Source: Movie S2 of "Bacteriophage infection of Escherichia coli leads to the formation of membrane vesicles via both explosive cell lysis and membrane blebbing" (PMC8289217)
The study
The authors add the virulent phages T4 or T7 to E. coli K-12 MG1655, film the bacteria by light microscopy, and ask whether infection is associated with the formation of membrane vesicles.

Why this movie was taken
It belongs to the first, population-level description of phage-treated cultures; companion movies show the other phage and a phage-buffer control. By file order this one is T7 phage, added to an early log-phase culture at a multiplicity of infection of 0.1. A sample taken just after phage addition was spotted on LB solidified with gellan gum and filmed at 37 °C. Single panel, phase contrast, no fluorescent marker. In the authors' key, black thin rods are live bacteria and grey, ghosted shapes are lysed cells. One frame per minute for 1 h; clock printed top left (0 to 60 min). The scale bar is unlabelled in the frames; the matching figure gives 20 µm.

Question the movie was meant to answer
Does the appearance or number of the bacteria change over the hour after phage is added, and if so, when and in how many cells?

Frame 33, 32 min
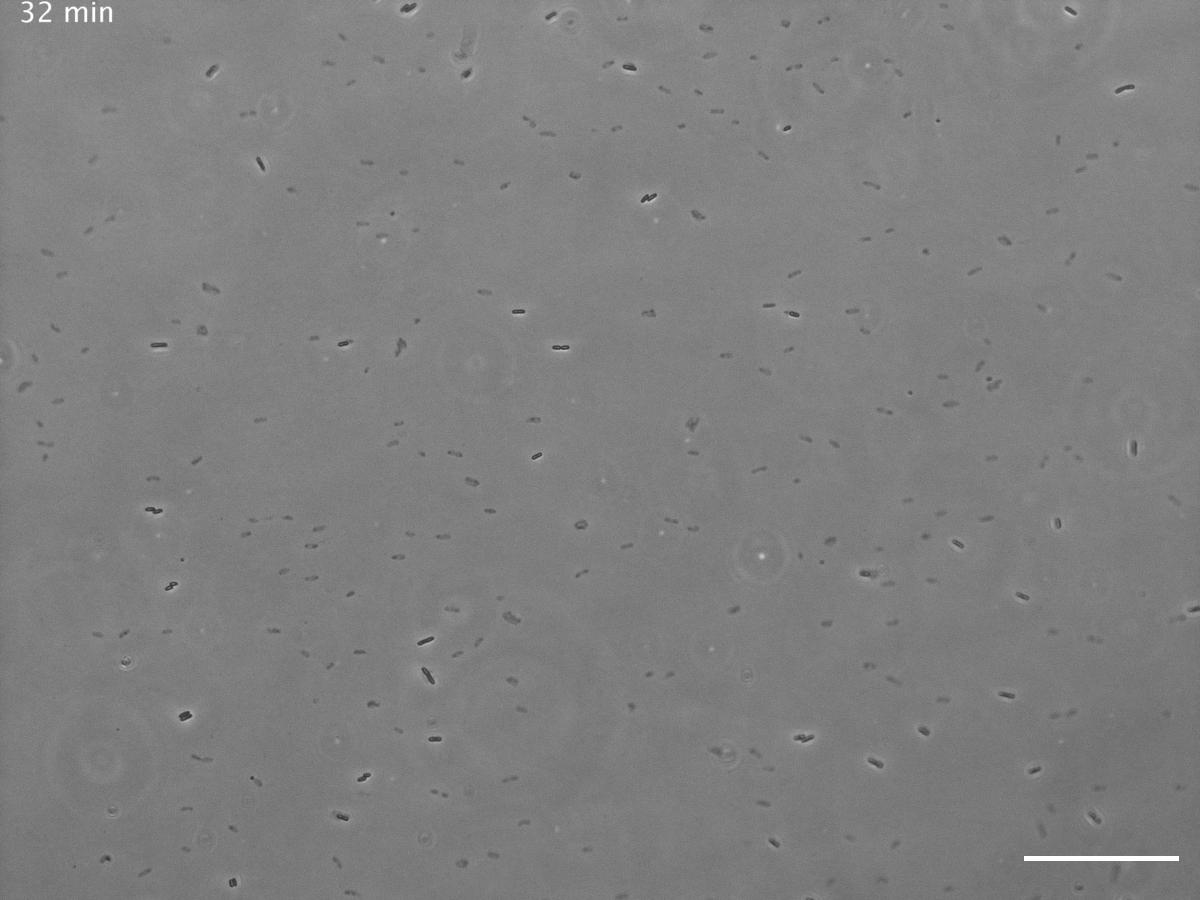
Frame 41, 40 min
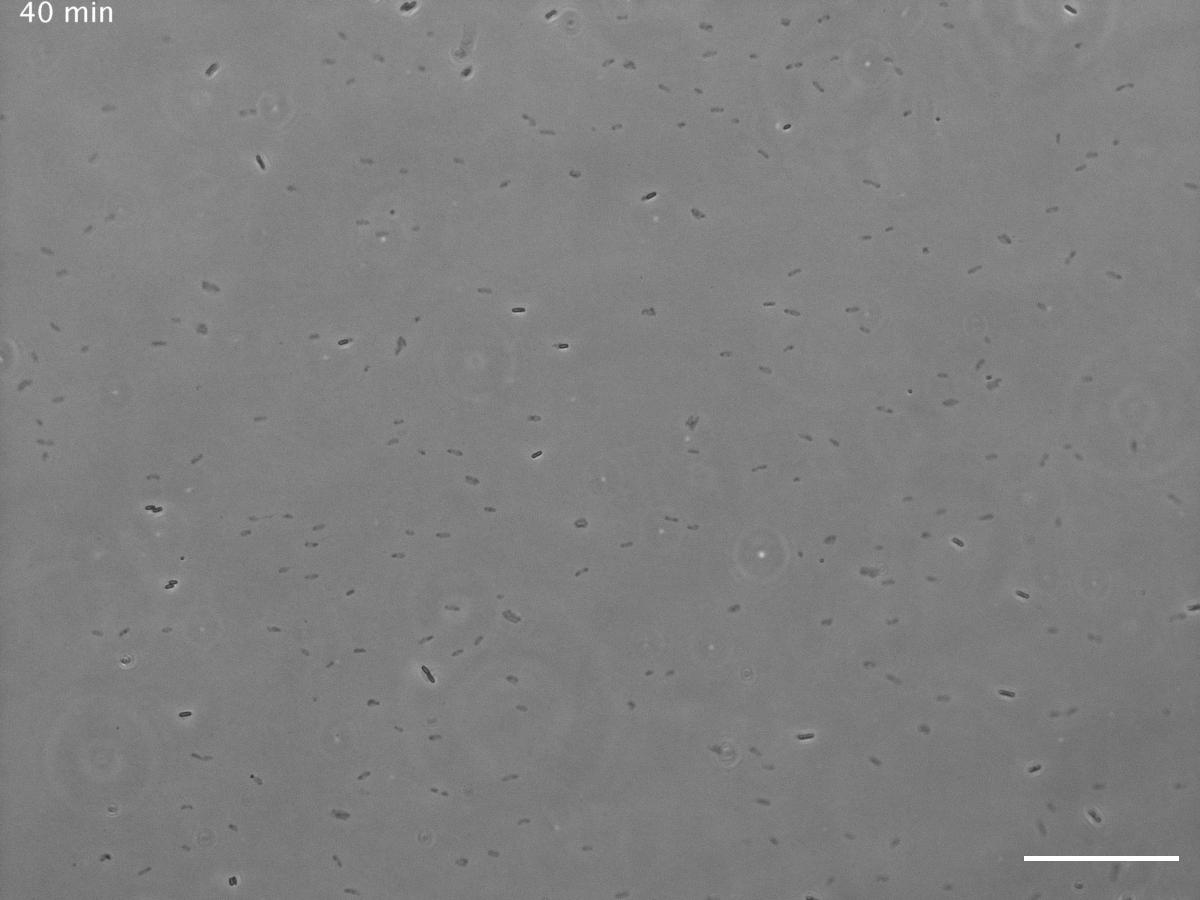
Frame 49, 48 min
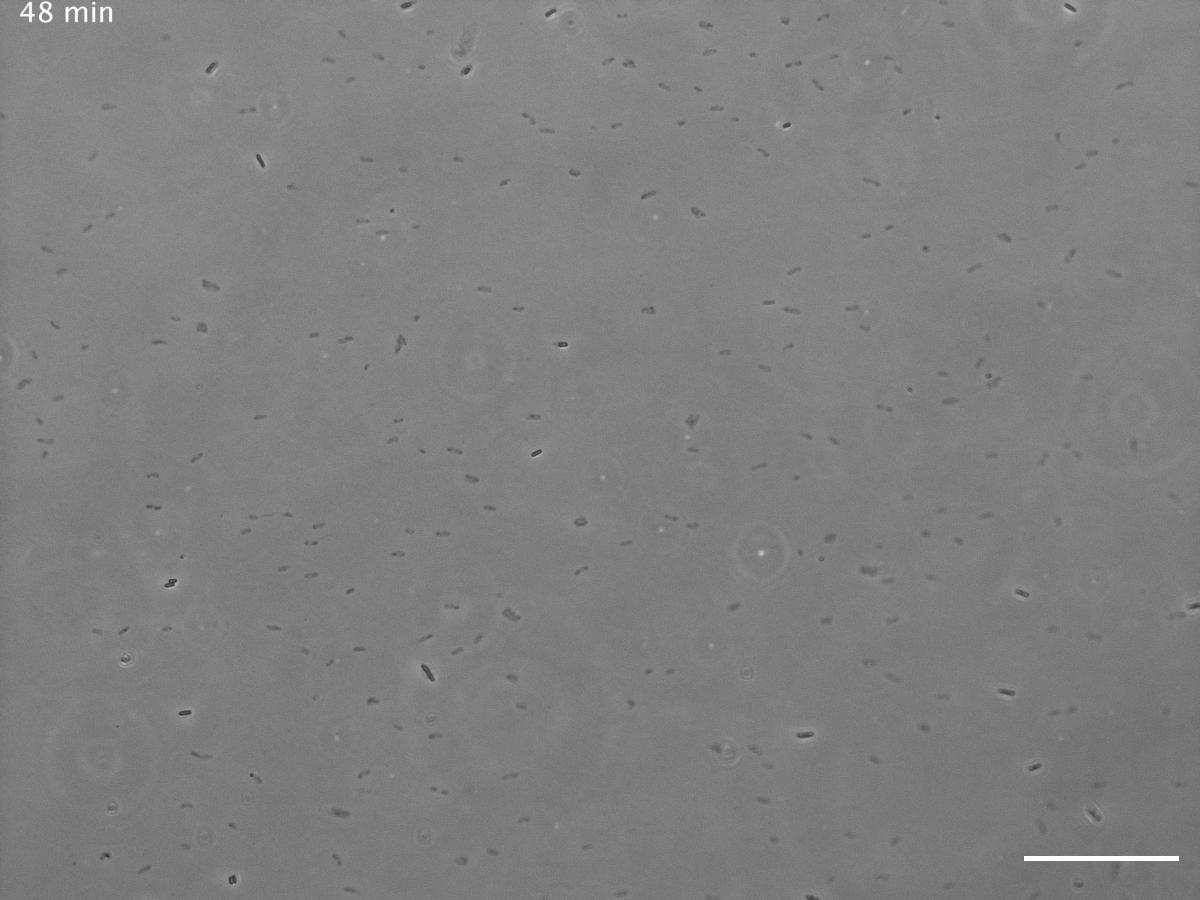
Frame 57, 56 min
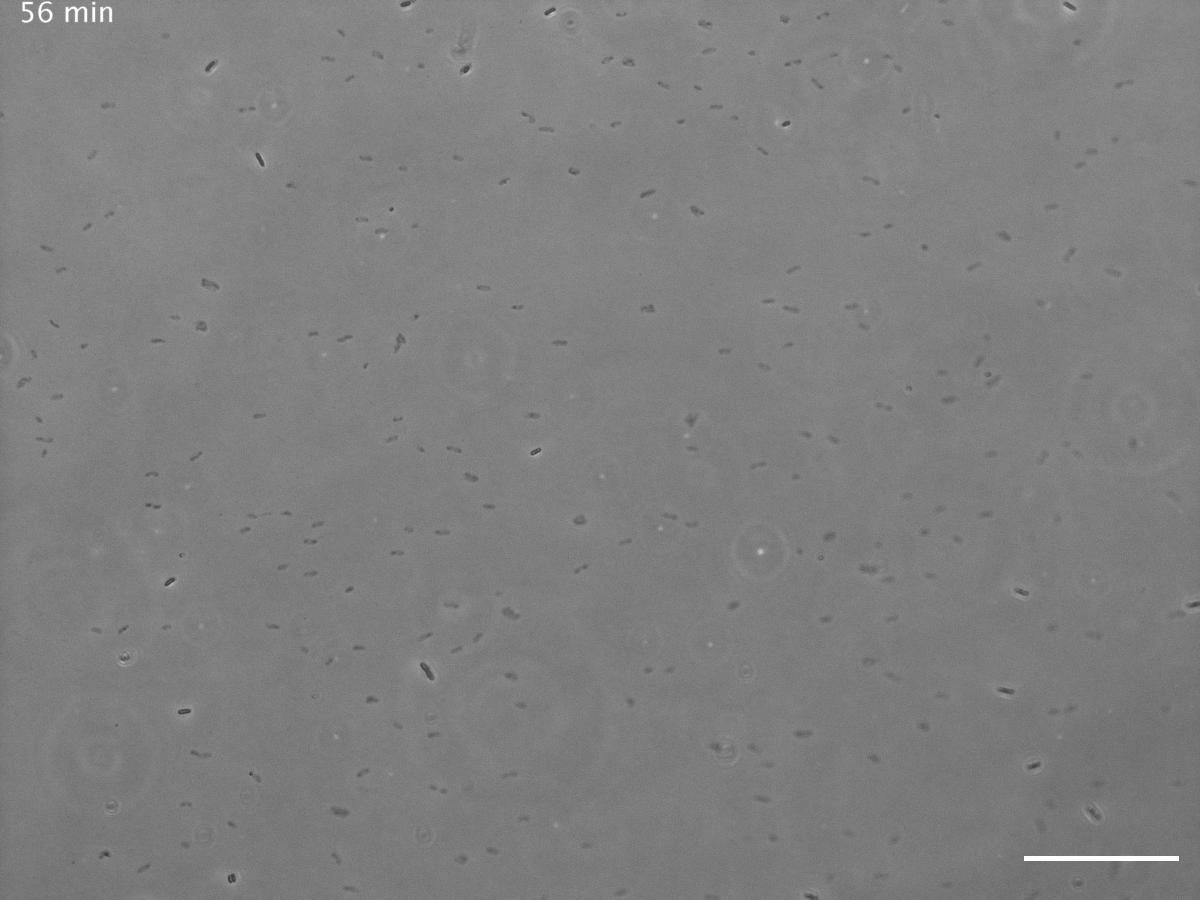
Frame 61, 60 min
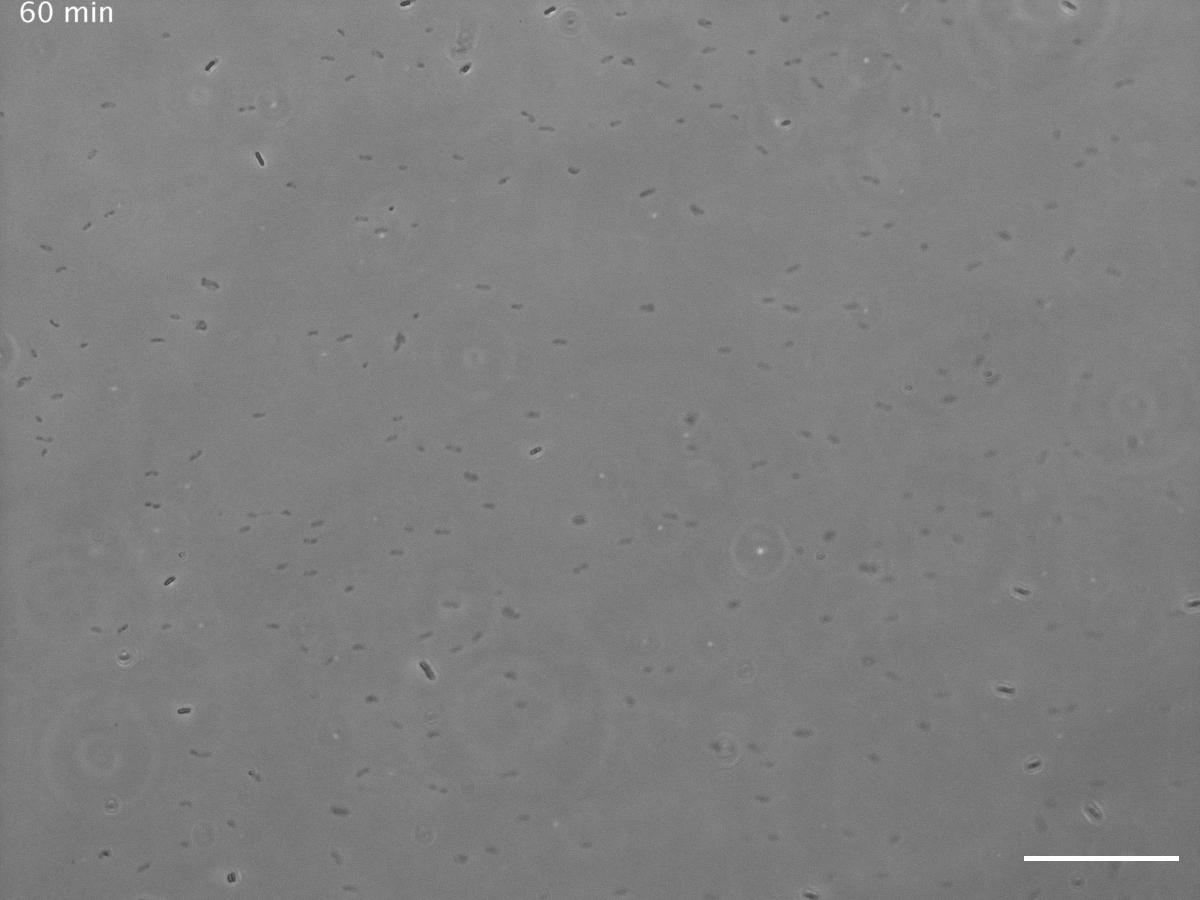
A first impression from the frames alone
A non-growing residue stays dark among ghosts for the whole hour. Frames: roughly 5-7% of bodies stay dark to 60 min, and single survivors neither elongate nor divide after about 40 min. Some never enlarged measurably, while others grew until 28-34 min and then stopped. Resistant mutants should keep growing, so this looks like a state of the cell rather than inherited resistance (inference). The cells that stopped late may be infected but unable to lyse, which would be a different class from those that never grew.

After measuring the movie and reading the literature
A few bacteria neither burst nor grow
In one film of bacteria treated with the virus T7, 16 dark rods (about 6-7% of the cells) had not burst by one hour, and 12 of the 14 that could be measured had stopped growing in the last 18 minutes, for a reason the film cannot show.

The film cannot say whether the unburst cells are infected, alive or able to regrow, and the one available test of the infection idea did not support it. What is solid is smaller.

T7 bursts most bacteria within half an hour. Sixteen rod-shaped bodies, about 17 of roughly 253 starting cells (6-7%), are still dark at the end. Late growth could be measured in 14. From 40 to 58 minutes, 12 of 14 are flat within 0.11 per hour and two are slow; all 14 fall below the control's first percentile, 0.46 per hour, although the slowest control object, at 0.13, overlaps. Eight of 16 are nearly flat for the whole hour, changing by 2-15%. In the buffer control, 0 of 235 objects failed to grow over the hour.

The proposed second class, cells that grew until 28-34 minutes and stopped, is not established. Only two or three of 16 grew appreciably, and they stopped or lost a sister at different times, from about 30 to 50 minutes. Four are last members of clumps whose neighbours burst early.

Why do they not grow? The first reader argued from the absence of resistant growers, but a rare mutant is not expected among 250 cells. My leading reading, at about 40%, is an early T7 hit followed by delayed or failed lysis. Cells that burst at 11-16 minutes grew as little over the first seven minutes (n=66) as the never-lysers (n=6), while late bursters (n=27) and the control grew more. Evidence against this: late bursters slowed only slightly before lysis (0.37 against 0.52 per hour, p=0.07), so growth arrest is not a clean mark of infection. Several flat survivors rose a little in the first 20 minutes. Burst neighbours are no evidence, since 198 of 204 burst bodies have them too. Lagging cells from the overnight culture and dead unburst cells remain live rivals. The T4 movie gives weak support, about three clean rods.

The source paper plots the plateau at about 91% lysed (Fig. 1d) and shows two of these rods (Fig. 1b), without measuring their growth in the passages read. Non-growing survivors beside lysed kin are already known for T4 in microfluidic refuges (PMC8509860). A single-cell T7 preprint exists that I could not open. What remains is a modest T7 example of a known kind, from one film, with its cause untested.

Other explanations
1. Lagging or carried-over stationary cells in which T7 is slow or blocked, about 25%. For: inoculum is overnight culture diluted about 1:11 and grown for 1 h; 8 of 16 are flat from near the start. Against: control from the same protocol has 0 of 235 such objects, but it is one field and a different sample.
2. Dead but unlysed, optically dark cells, about 20%. Nothing in phase contrast excludes it; a dye would.
3. Ordinary late tail of infection in a short film, about 12%. Fits 39 and perhaps 52 and 59; does not fit the 8 flat bodies.
4. Inherited resistance, under 2%. No measurable survivor grows at the usual control rate, but a rare mutant is not expected among about 250 cells, so this absence says little. The first reader's step from 'no mutant' to 'cell state' is therefore weak.
5. Image artefact, under 2% for the main residue. Same bodies followed through drift; growth visible in control and late lysers. Some bodies at edges and lower right are out of focus.

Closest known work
Nearest, PMC8509860 (opened passages): single E. coli with T4 in microfluidic refuges; some stay viable but non-growing at 24 h although clones beside them lysed, without genetic resistance. Same: non-growing survivors beside lysed kin. Differs: T4, flow device, live/dead stain, 24 h. What is left as new: the same appearance with T7 on an open gel pad, for 1 h, without a viability test.
PMC10491631 (opened passages): T4; has a class of 'survivors without doubling'; slow growers survive in isolation.
PMC5014867 (opened passages): T4 'hibernation' in stationary cells; cites T7 as infecting starved cells successfully with longer latent periods.
PMC12991254 (opened passages): model; cites a single-cell T7 study (Wedd et al., bioRxiv 2024) that I could not open and that may already cover this.
PMC10761892 (abstract only): phages suspend replication in deep-dormant hosts.

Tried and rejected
Growth arrest as a marker of infection: late lysers slow only slightly before lysis (p=0.07-0.18), so my earlier confidence was lowered. Closeness to lysed bodies: uninformative (198 of 204 lysed bodies have one as well). Minimum-intensity lysis times mislabelled ghosts as survivors; replaced by a step in dark area. Automatic survivor lists of a check (21 in T7, 41 in T4) include ghosts and clumps; the T7 count is from inspected strips. Two of eight 'never lysed' objects in a check are gradual ghosts and were dropped in a check. Length fails for a folding pair (39), so area was used. Integrated phase darkness is too focus-sensitive for changes below about 15%. The scale-bar detector found nothing; the scale (154 px per 20 um) is read by eye.

